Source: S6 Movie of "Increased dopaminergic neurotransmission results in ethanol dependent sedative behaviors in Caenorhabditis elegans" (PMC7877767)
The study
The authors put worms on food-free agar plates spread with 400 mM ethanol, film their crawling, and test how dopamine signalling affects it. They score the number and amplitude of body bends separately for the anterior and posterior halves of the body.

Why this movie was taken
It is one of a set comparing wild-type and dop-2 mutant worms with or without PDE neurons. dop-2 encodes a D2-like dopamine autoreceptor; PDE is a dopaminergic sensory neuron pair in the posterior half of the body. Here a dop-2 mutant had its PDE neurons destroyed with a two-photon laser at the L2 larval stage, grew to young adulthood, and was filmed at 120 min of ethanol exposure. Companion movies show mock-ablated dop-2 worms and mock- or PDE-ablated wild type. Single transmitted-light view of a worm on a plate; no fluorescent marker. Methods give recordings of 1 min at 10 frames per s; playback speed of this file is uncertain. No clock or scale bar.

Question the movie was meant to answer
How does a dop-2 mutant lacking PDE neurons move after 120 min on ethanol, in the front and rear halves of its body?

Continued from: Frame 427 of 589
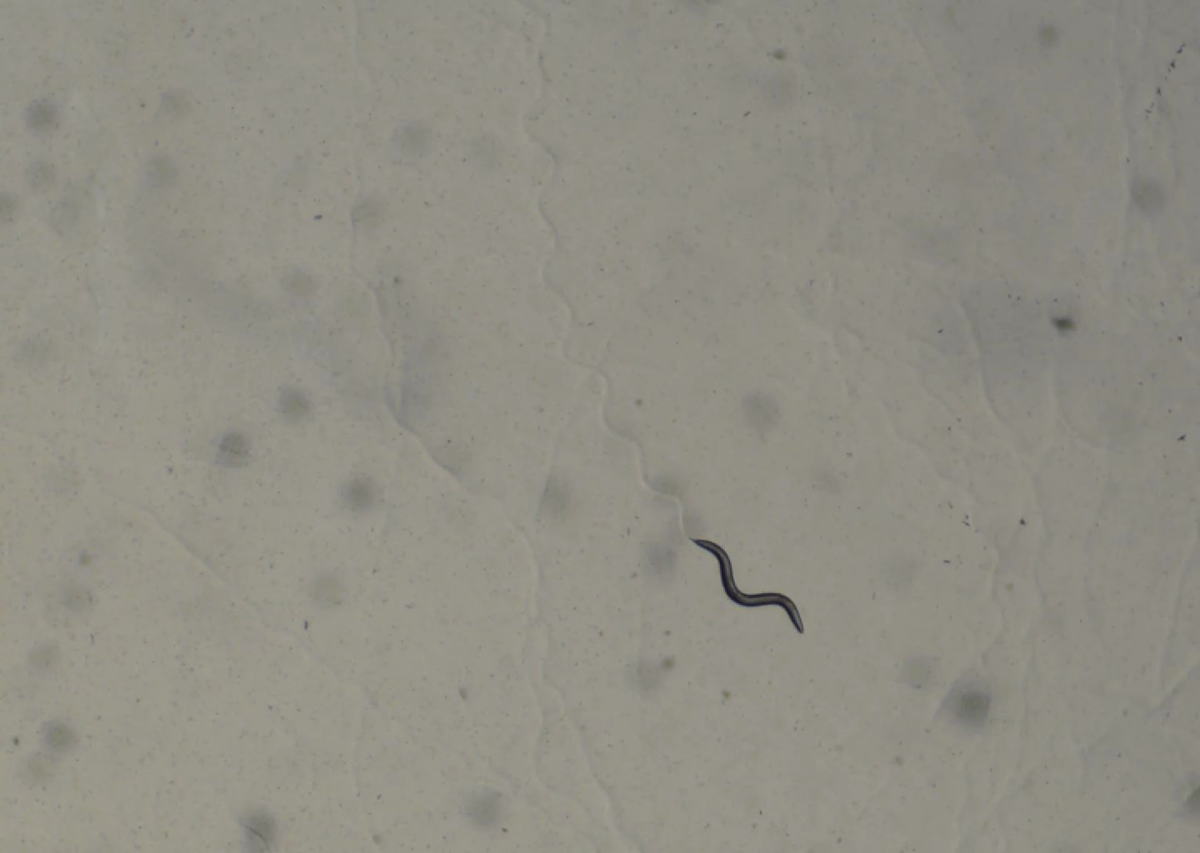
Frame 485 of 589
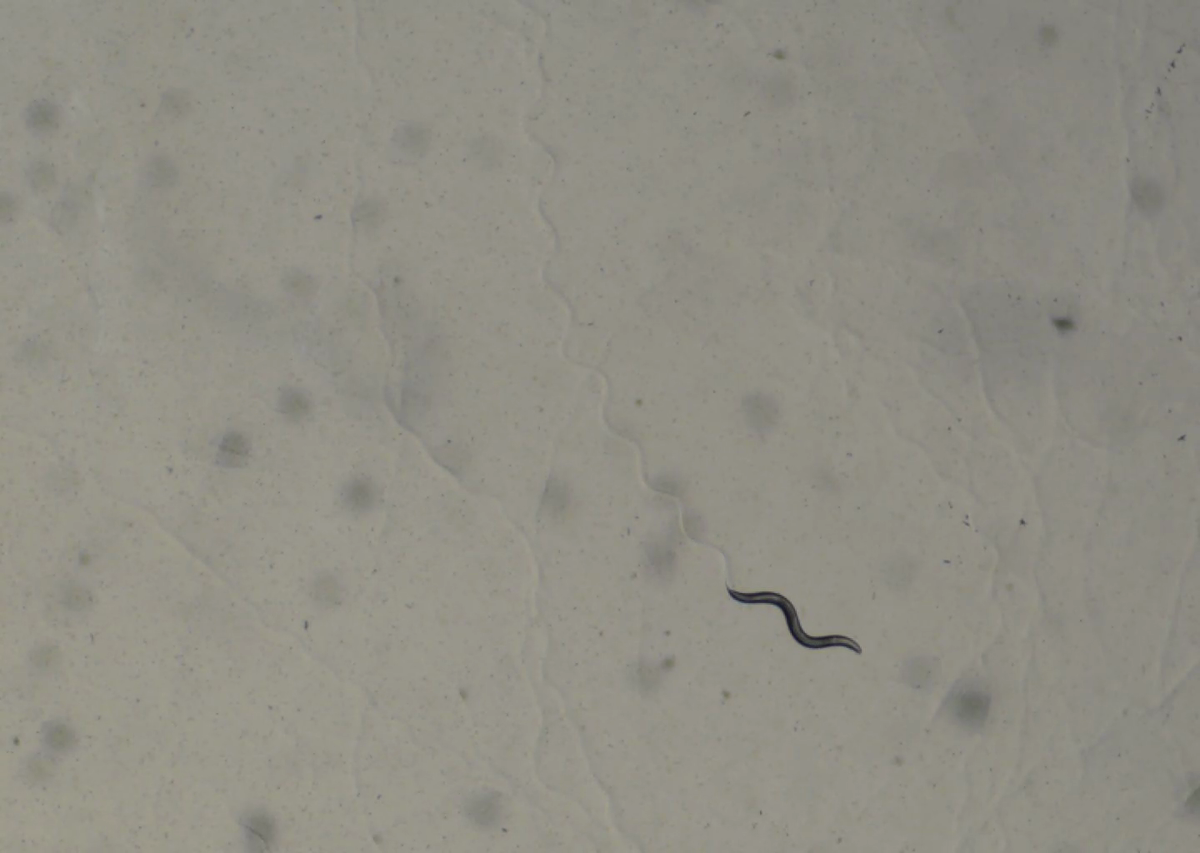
The worm carries its wave through more than half a cycle of steady forward crawling, advancing by about 40% of its body length. The neck hook deepens again before it unwinds, so the slight opening in the last note was a small head movement, not an early return swing. The head circuit then switches: the tip swings to the opposite side, eases and re-curls once, and by the end is turning back. This probably reflects alternating activation of opposing neck muscles.

The former neck bend, nearly fixed on the agar, now lies in the rear half and is still clear, while the tail rounds the older bend and leaves a fresh groove. The posterior again passes on a front-generated bend without PDE.

The crawling pace stays close to the recent one, slightly above 0.2 body lengths per s at 10 camera images per s. The newest head reversal comes just over 1 s after the last, the same spacing as the two head switches before it. It is still shallow, but its timing fits the next full swing of an unchanged rhythm.

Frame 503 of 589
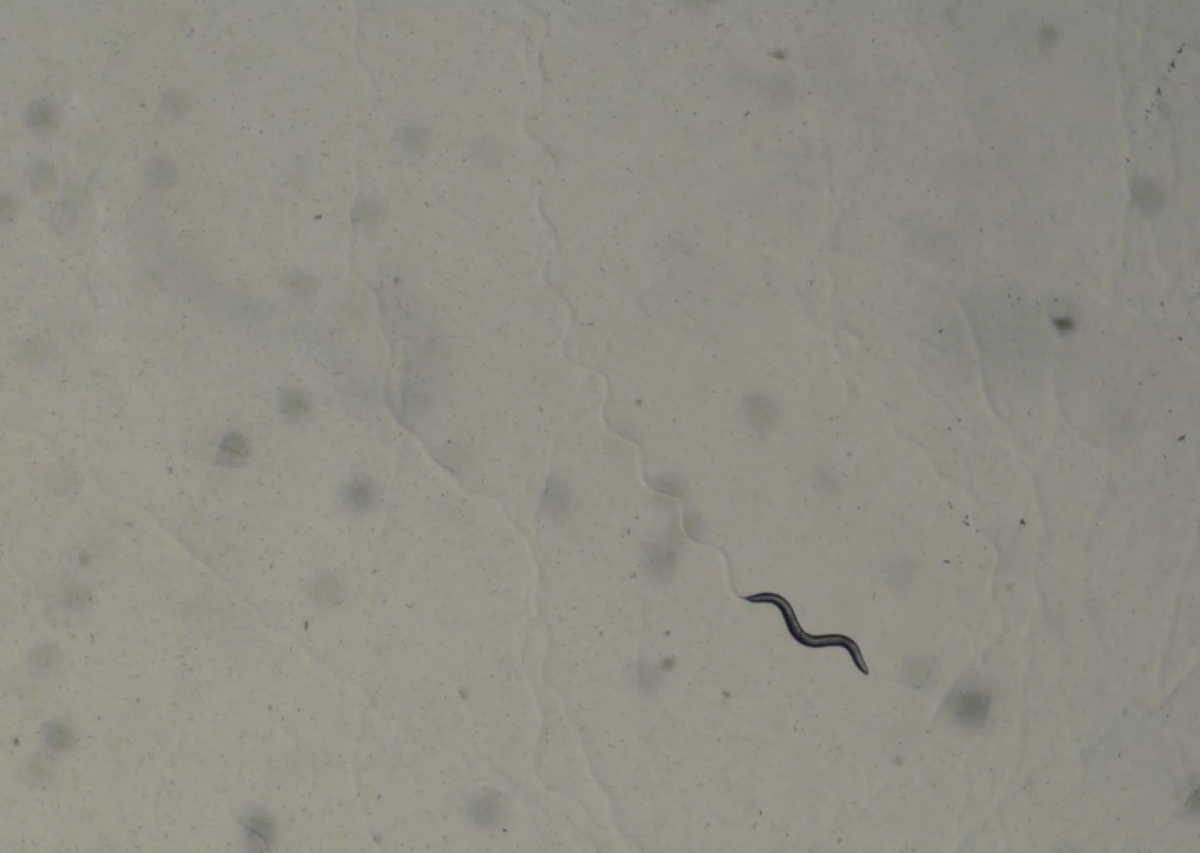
The head motor circuit completes the swing that was only starting, so the shallow reversal in the last note was the next full head swing. The head tip turns sharply within about 0.3 s at 10 camera images per s, forming a hook. The hook then opens slightly as the worm slides forward through it. Neck muscle on the newly active side probably shortens quickly and then stays contracted while the bend begins to pass into the neck.

Head and tail both advance by just over one-tenth of body length, at nearly the same pace as before, so the body wave and the head swing remain in step. The new front bend stands about as far from the one behind it as in earlier waves, which again shows a regular rhythm.

The rear bend remains clear, in fact as deep as the front one, and nearly fixed on the agar. It now lies closer to the tail, which slides out of the older curve. Without PDE, the posterior still follows the front in step.

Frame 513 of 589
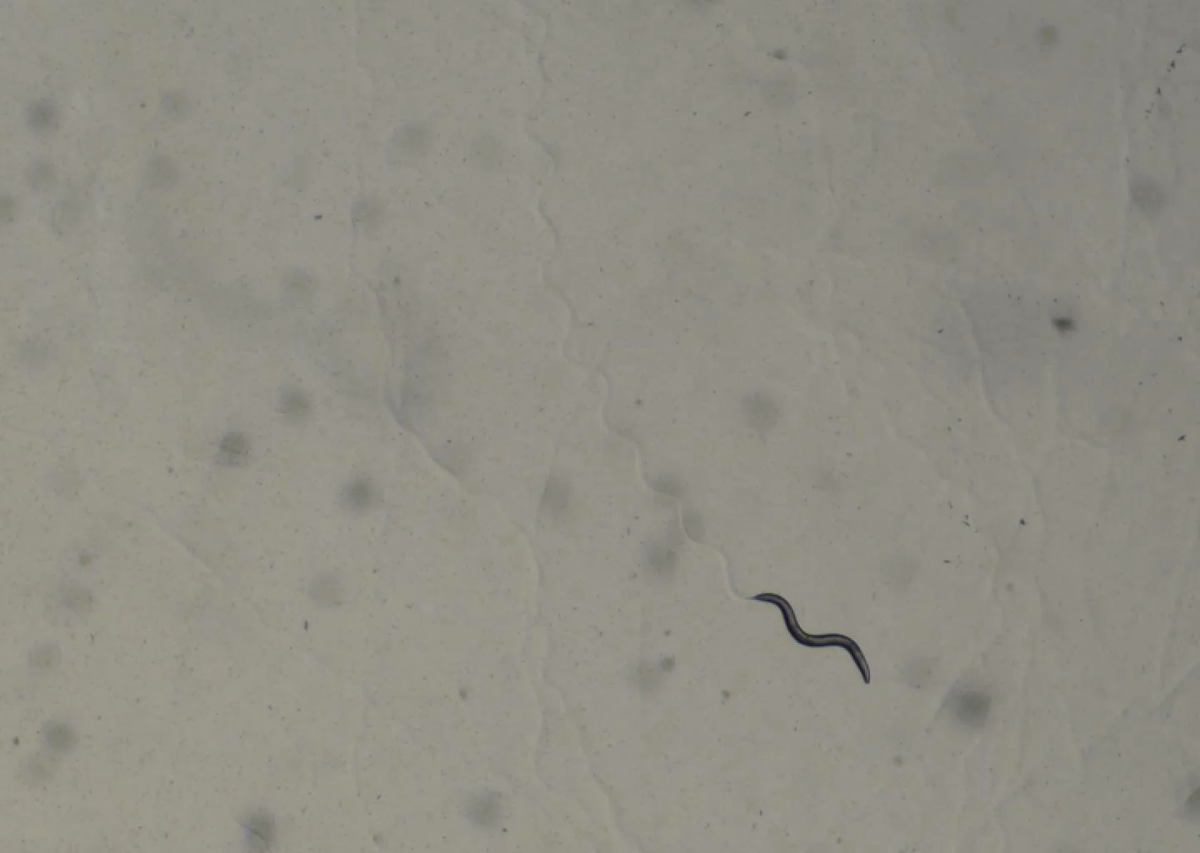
The worm keeps crawling forward, and its head circuit holds the swing to the same side. The tip first slides out nearly straight, lengthening the neck ahead of the hook, then curls slightly further inward. The slight opening noted before was therefore not the start of a return swing. Neck muscle on the shortened side probably stays active while the bend it made begins to pass into the front half.

Head and tail each advance by about 5–6% of body length in roughly 0.3 s at 10 camera images per s, close to the recent pace or slightly below it. The last few frames repeat one image, so they do not show a pause.

The bends behind the head keep their place on the agar while the tail slips around the oldest curve. Front and rear therefore still move as one without PDE, though this small step adds little about bend depth.

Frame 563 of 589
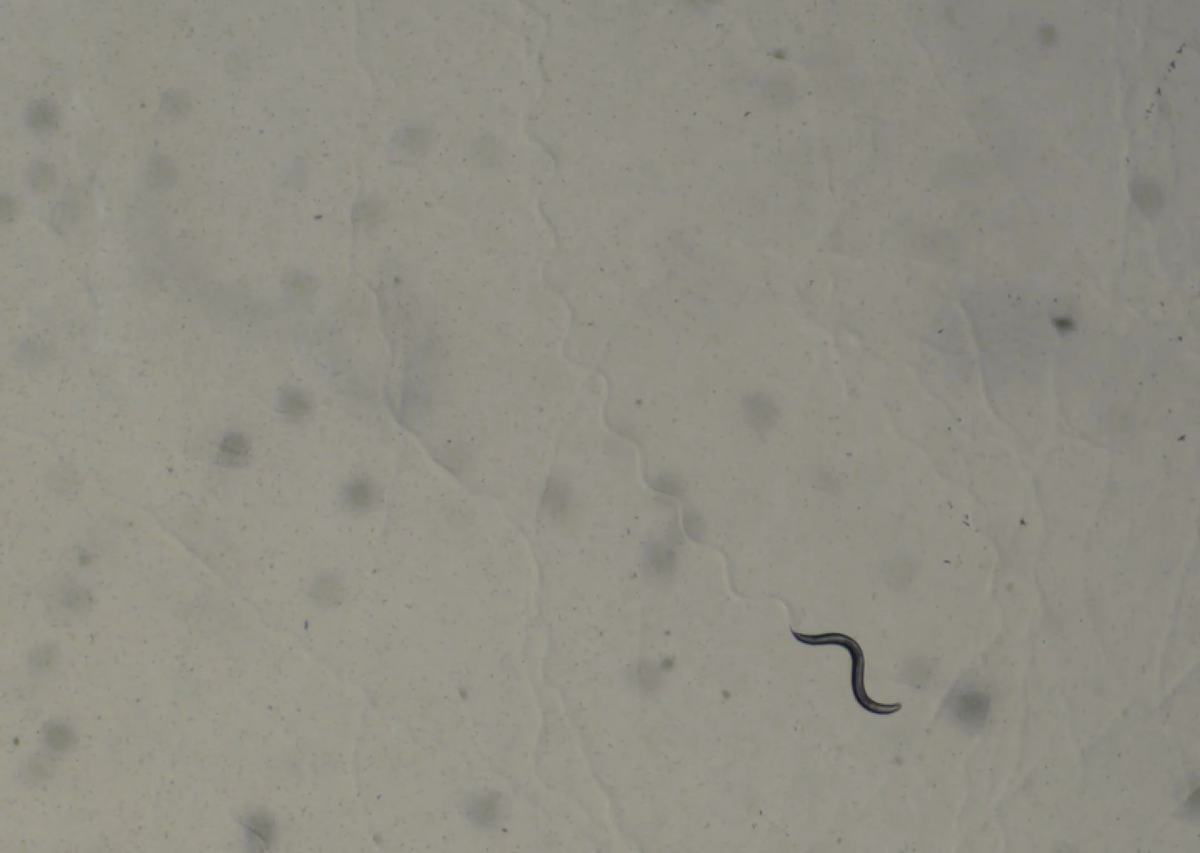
The worm passes about another half bend cycle tailward as it crawls steadily forward. The head first curls further to the same side for about 0.3 s at 10 camera images per s. The neck circuit then switches: the tip straightens and bends the other way, easing once before it closes into a hook. Neck muscle on the opposite side is probably shortening in turn.

The late inward curl enlarges the previous front bend. That deep bend now lies just behind midbody, almost fixed on the agar, while the tail withdraws around the older curve and leaves it as a groove. The posterior therefore again receives a strong front-made bend without PDE; the gentler curve near the tail is an older, shallower one.

Head and tail each gain about a third of body length at an unchanged pace, about 0.2 body lengths per s. The head swing takes somewhat longer than the last few, so head timing varies even while speed holds. This favours ordinary fluctuation over progressive depression.

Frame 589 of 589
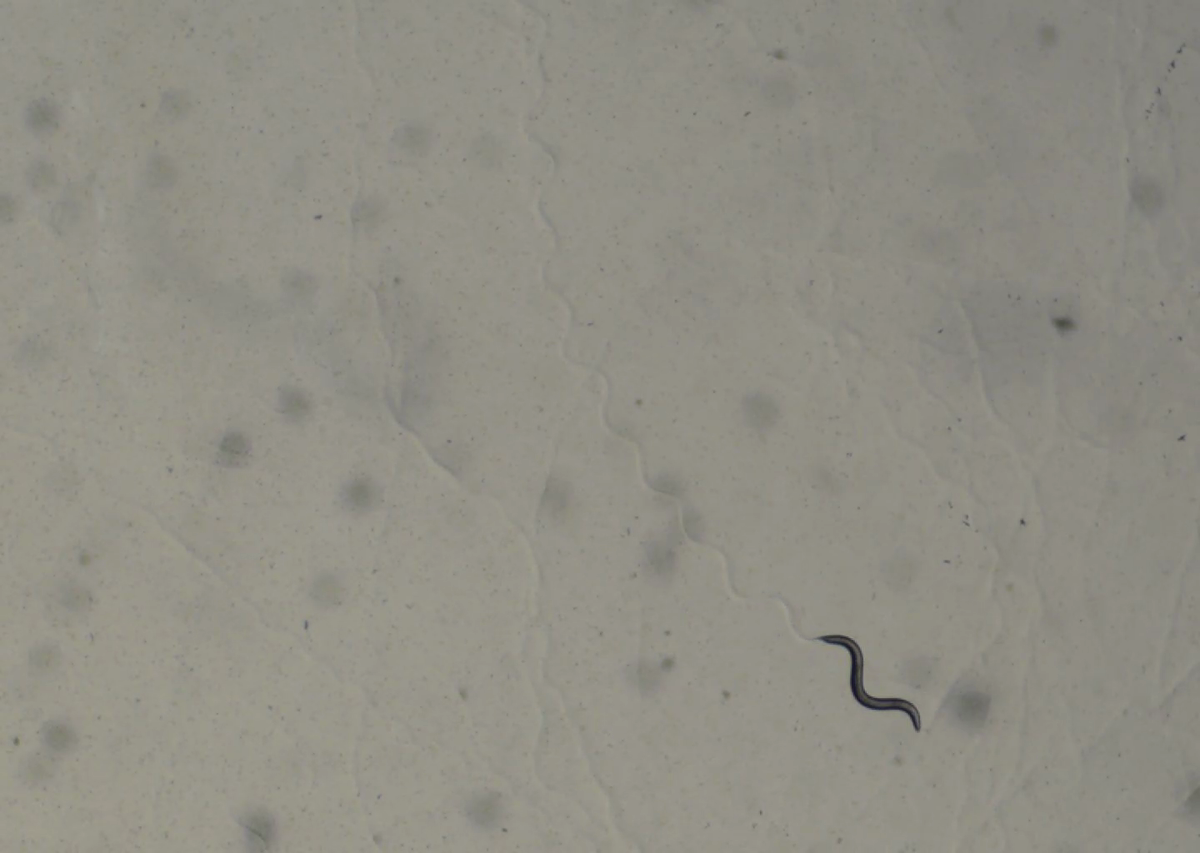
The head motor circuit switches sides once more as the worm keeps crawling forward. The tip holds its old curl briefly, straightens within about 0.3 s at 10 camera images per s, then bends progressively the other way into a hook. Opposing neck muscles have probably traded contraction and relaxation. The previous front bend now lies near midbody, and the deep bend just behind midbody has moved farther into the rear half, still clear and nearly fixed on the agar. The tail withdraws along its curve in step with the head, each gaining about one-sixth of body length, so the pace is unchanged.

Over the movie, this *dop-2* worm passes about seven bend cycles without a reversal or lasting pause. The front and rear halves share the same rhythm, and strong bends reach the tail without PDE. PDE is therefore dispensable for rear-body propagation in this animal, but whether its loss restored movement needs the mock-ablated *dop-2* worm.

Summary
*C. elegans* crawls by making bends at the head and passing them tailward. Cholinergic motor neurons contract one side, GABAergic neurons relax the other, and stretch feedback probably links neighbouring segments. Dopamine tunes this circuit. In this *dop-2* mutant the PDE source is gone, while the head dopamine neurons should remain.

The worm crawled forward throughout, sliding about 3.7 body lengths along its track and ending 3.2 body lengths from its start. Each camera image is shown three times, so the 589 frames hold about 197 images, roughly 20 s if the camera took 10 per s. On that clock the mean pace was about 0.19 body lengths per s and the mean cycle about 2.8 s. Pace was steady near 0.20 body lengths per s to about frame 193, fell quickly to 0.13, and recovered just as quickly near frame 337 to about 0.21. The cycle lengthened from 2.8 s to about 3.6 s, shortened to 2.0–2.5 s, then lengthened again to about 3 s at the end. Bends held nearly still on the agar while the body slid through, and the tail left a continuous sinuous groove. Head and tail slowed and recovered together.

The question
After 120 min on ethanol, this PDE-ablated *dop-2* worm crawls with good coordination at an ordinary pace, and both halves bend. About seven cycles pass through the neck, midbody and rear alike, without reversal or lasting pause. Curvature in the rear half averages about 93% of that in the front. Strong front bends reach the rear half (frames 59–107, 269–343, 427–485, 513–589), and the gentler rear curves at frame 269 were transient.

The companion worms, one each, fit an improvement. The mock-ablated *dop-2* worm bends its rear half only about 0.6 times as strongly as its front and covers just over one body length in about 23 s, if also filmed at 10 images per s. An unablated *dop-2* worm moves its head but advances only about a fifth of a body length. Wild-type worms, with or without PDE, cover about 0.13–0.20 body lengths per s with a rear-to-front ratio near 0.8. The movie thus answers clearly for this animal. It supports, but one worm per group cannot prove, that losing PDE restores movement. The cycle is slower than the 0.47 Hz reported for most wild-type crawling (PMC7986531), but an ethanol cause is not shown without ethanol-free worms. The ablation itself cannot be verified here.

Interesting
The heading drifts steadily toward one side, by about 35°, through about frame 496, then roughly holds. A dorsal–ventral bias in bending, or a shallow ethanol or other gradient, could cause this. I am fairly sure of the drift, not its cause. Tracking many worms with known dorsal–ventral orientation, on evenly and unevenly spread plates, would separate these.

The head sometimes eases and re-curls within one swing (frames 247–269, 269–343, 427–485, 513–563), probably fine head movement superimposed on the body wave. Confidence is moderate, since the movements are small and intermittent. Higher-magnification curvature tracking, with calcium imaging of head motor neurons, would test it.

Pace falls and recovers abruptly, without loss of front–rear coordination (about frames 193–337). This could mean descending drive switches between levels independently of wave propagation; ordinary fluctuation or agar resistance could also explain it, and a change in camera timing would look the same. The slowing in the file is certain, the cause is not. Recording AVB or B-type motor neuron activity during longer crawls, with and without ethanol, would help.

